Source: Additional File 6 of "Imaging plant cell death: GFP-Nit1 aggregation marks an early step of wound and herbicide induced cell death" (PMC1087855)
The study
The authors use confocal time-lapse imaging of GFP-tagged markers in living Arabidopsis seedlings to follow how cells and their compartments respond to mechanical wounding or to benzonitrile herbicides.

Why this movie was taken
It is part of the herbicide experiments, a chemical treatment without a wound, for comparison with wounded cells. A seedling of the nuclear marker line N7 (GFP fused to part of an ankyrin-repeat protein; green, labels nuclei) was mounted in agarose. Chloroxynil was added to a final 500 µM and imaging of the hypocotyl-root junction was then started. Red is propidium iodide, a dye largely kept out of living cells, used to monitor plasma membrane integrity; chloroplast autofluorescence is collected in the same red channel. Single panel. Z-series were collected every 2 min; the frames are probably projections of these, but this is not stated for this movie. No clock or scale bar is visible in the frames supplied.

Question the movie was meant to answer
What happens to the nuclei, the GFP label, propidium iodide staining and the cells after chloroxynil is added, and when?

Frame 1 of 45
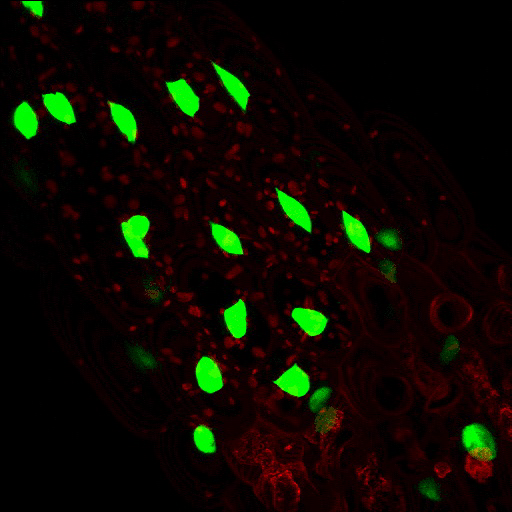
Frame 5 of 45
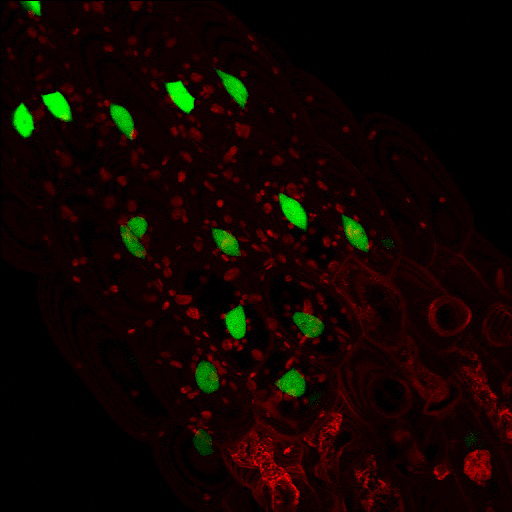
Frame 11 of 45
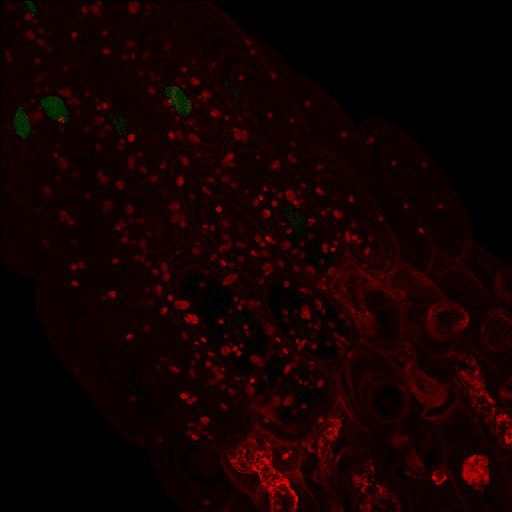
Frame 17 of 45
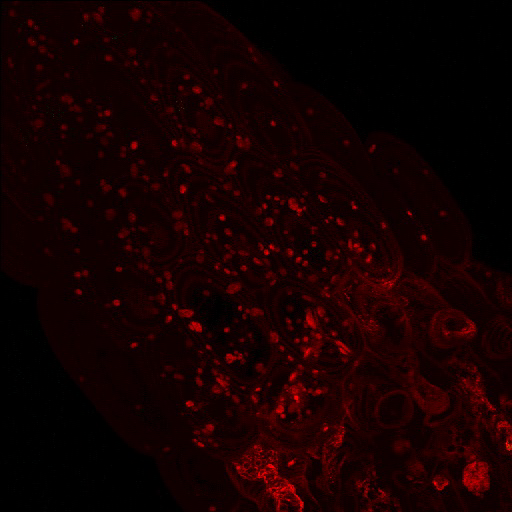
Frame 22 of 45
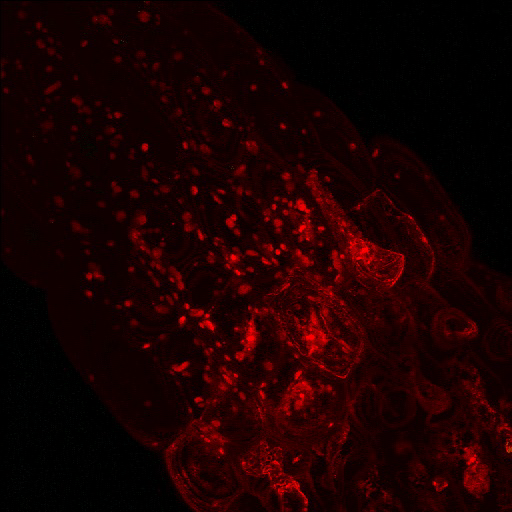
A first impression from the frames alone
Chloroplast autofluorescence seems to rise after N7 fades, first near the root. Seen: chloroplasts at the junction look dim early, but sharper and brighter by frames 8-12 and again by frames 16-19, before clear dye entry; those farther up brighten less and later. Known: benzonitriles inhibit photosystem II, which can raise chlorophyll fluorescence, and uncouplers collapse the pH gradient that sustains part of fluorescence quenching. Inference: the red channel may be reporting the drug's arrival in plastids as well as dye entry, giving a second readout of the root-to-hypocotyl gradient independent of N7. The notes record only rounding and sharpening. Focus or display scaling could contribute.

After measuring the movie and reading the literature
No early chloroplast brightening; late rise accompanies cell death
After the herbicide removes the nuclear label, chloroplast brightness stays flat for many minutes, then rises near the root around the time the red death dye enters, although in two of seven cells it rose a few minutes before the nucleus stained.

What speaks against a simple dismissal comes first. In 2 of 7 cells, B and H, chloroplasts brighten by 25-54% two to four frames before the nucleus stains, and in H the red between plastids is still nearly flat. Across 103 junction chloroplasts the order of chloroplast and background rise flips with the threshold used: 29 background-first to 19 chloroplast-first, or 23 to 28. The tests that would settle this, a dye-free herbicide run, a pure PSII blocker and a pure uncoupler, cannot be done on these files.

The early part of the finding fails. While N7 drains from the nuclei, 304 tracked chloroplasts keep 0.967 of their integrated signal from frames 3-5 to 8-12, and the 103 near the junction keep 0.988 (0.949-1.014); 64 rise by over 10% and 116 fall. A 20% gain injected into the same pixels is recovered as 1.16. Peaks near the junction rise about 5-8% and spots narrow slightly, which is sharpening and matches the first reader's own refuting outcome. The initial dimness is partly a frame 1-3 rise shared by root walls and debris, and partly red lost beside saturated green nuclei.

The later part is real. By frames 18-19, 51 of 103 junction chloroplasts have risen by over 20%, against 18 of 137 in the upper hypocotyl, where more fall than rise. Most of the 51, 42, lie where the surrounding red has also climbed. The 26 junction chloroplasts with little background rise give 1.107 (0.953-1.260), which decides nothing. In cells A, C and D nuclear red rises with or before the plastids.

The best reading is that dye entry and plastid crowding in dying cells explain most of the late rise. That is inferred: one red channel cannot separate propidium iodide from chloroplast fluorescence. The specific idea, that the red channel reports drug arrival through PSII alongside N7, is not supported: nothing happens at the N7 fade, and even B and H brighten about 8-12 frames later. Detection at 596-615 nm makes this channel a poor PSII reporter, so no statement about PSII itself follows.

The N7 gradient stands, with overlap: G<30 at frames 7-10 for nuclei near the junction, 9-13 for upper ones. The source paper reports N7 loss, then nuclear dye staining, then collapse, without chloroplast measurements. The nearest paper I opened, PMC5472976, already reads PSII herbicides from chlorophyll fluorescence. What remains new is only the B and H exception, from one seedling.

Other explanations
PSII block reporting drug arrival (0.05): should track the N7 fade at frames 5-12; it does not, and even in cells B and H brightening starts about 8-12 frames after their N7 has faded. Red was collected at 596-615 nm, away from the main chlorophyll peak (established), so the drug's effect on PSII is not excluded, only not seen.
Plastid-intrinsic brightening late in death, before nuclear dye (0.15): for, 2 of 7 cells, H with flat inter-plastid red; against, width also rises there (H 2.31 to 2.42), as crowding would give, and A, C, D do not show it.
Loss of pH-dependent quenching (0.02): same failure as PSII at frames 5-12; late version cannot be separated from the previous rival.
Focus or drift only (0.05): drift about 15 px by frame 17; may explain sharpening and some plastid-level scatter, not nuclei turning red.
Display or gain rescaling: may contribute to frames 1-3; cannot make junction chloroplasts rise while upper ones stay flat at frames 18-19.
Green masking: contributor early only; chloroplasts away from green are also flat, 0.92-1.04.

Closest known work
PMC5472976 (opened, passages; nearest): a PSII herbicide changes chlorophyll fluorescence lifetime in wheat leaves at 2.5 h, and it cites diuron uptake imaged by chlorophyll fluorescence. Same proposed readout; differs in herbicide, time, 600-730 nm detection and no propidium iodide.
PMC7999708 (opened, passages): atrazine brightens chlorophyll fluorescence along veins from about 2 h; leaf scale.
PMC1087855 (source, opened): same movie, late nuclear propidium iodide staining; no chloroplast measurement.
PMC7238274 and PMC4802709: abstracts only (Bromicide and chlorophyll transients; propidium iodide imaging of cell death).
Left as new: only an unexplained plastid brightening before nuclear staining in 2 of 7 cells; not established.

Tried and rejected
My earlier claim that background red always leads chloroplast rise: rejected, order depends on threshold. My earlier wording that former nuclei stain in the same cells: true for A, C, D, not for all. Global drift estimate fails late. Chloroplasts far from green. Forced photometry. Injected gain. Lag analysis: no clear lead or lag. Per-cell traces have 10-23 plastids per cell and drift-shifted fixed nuclear masks; cell C plastids fall to about 0.5 as the surroundings stain, an effect of background subtraction that could also hide a rise elsewhere. False-rise check: 1 of 304 has a sustained >1.25 run in frames 3-11. S4 check is coarse because plastids change focus.

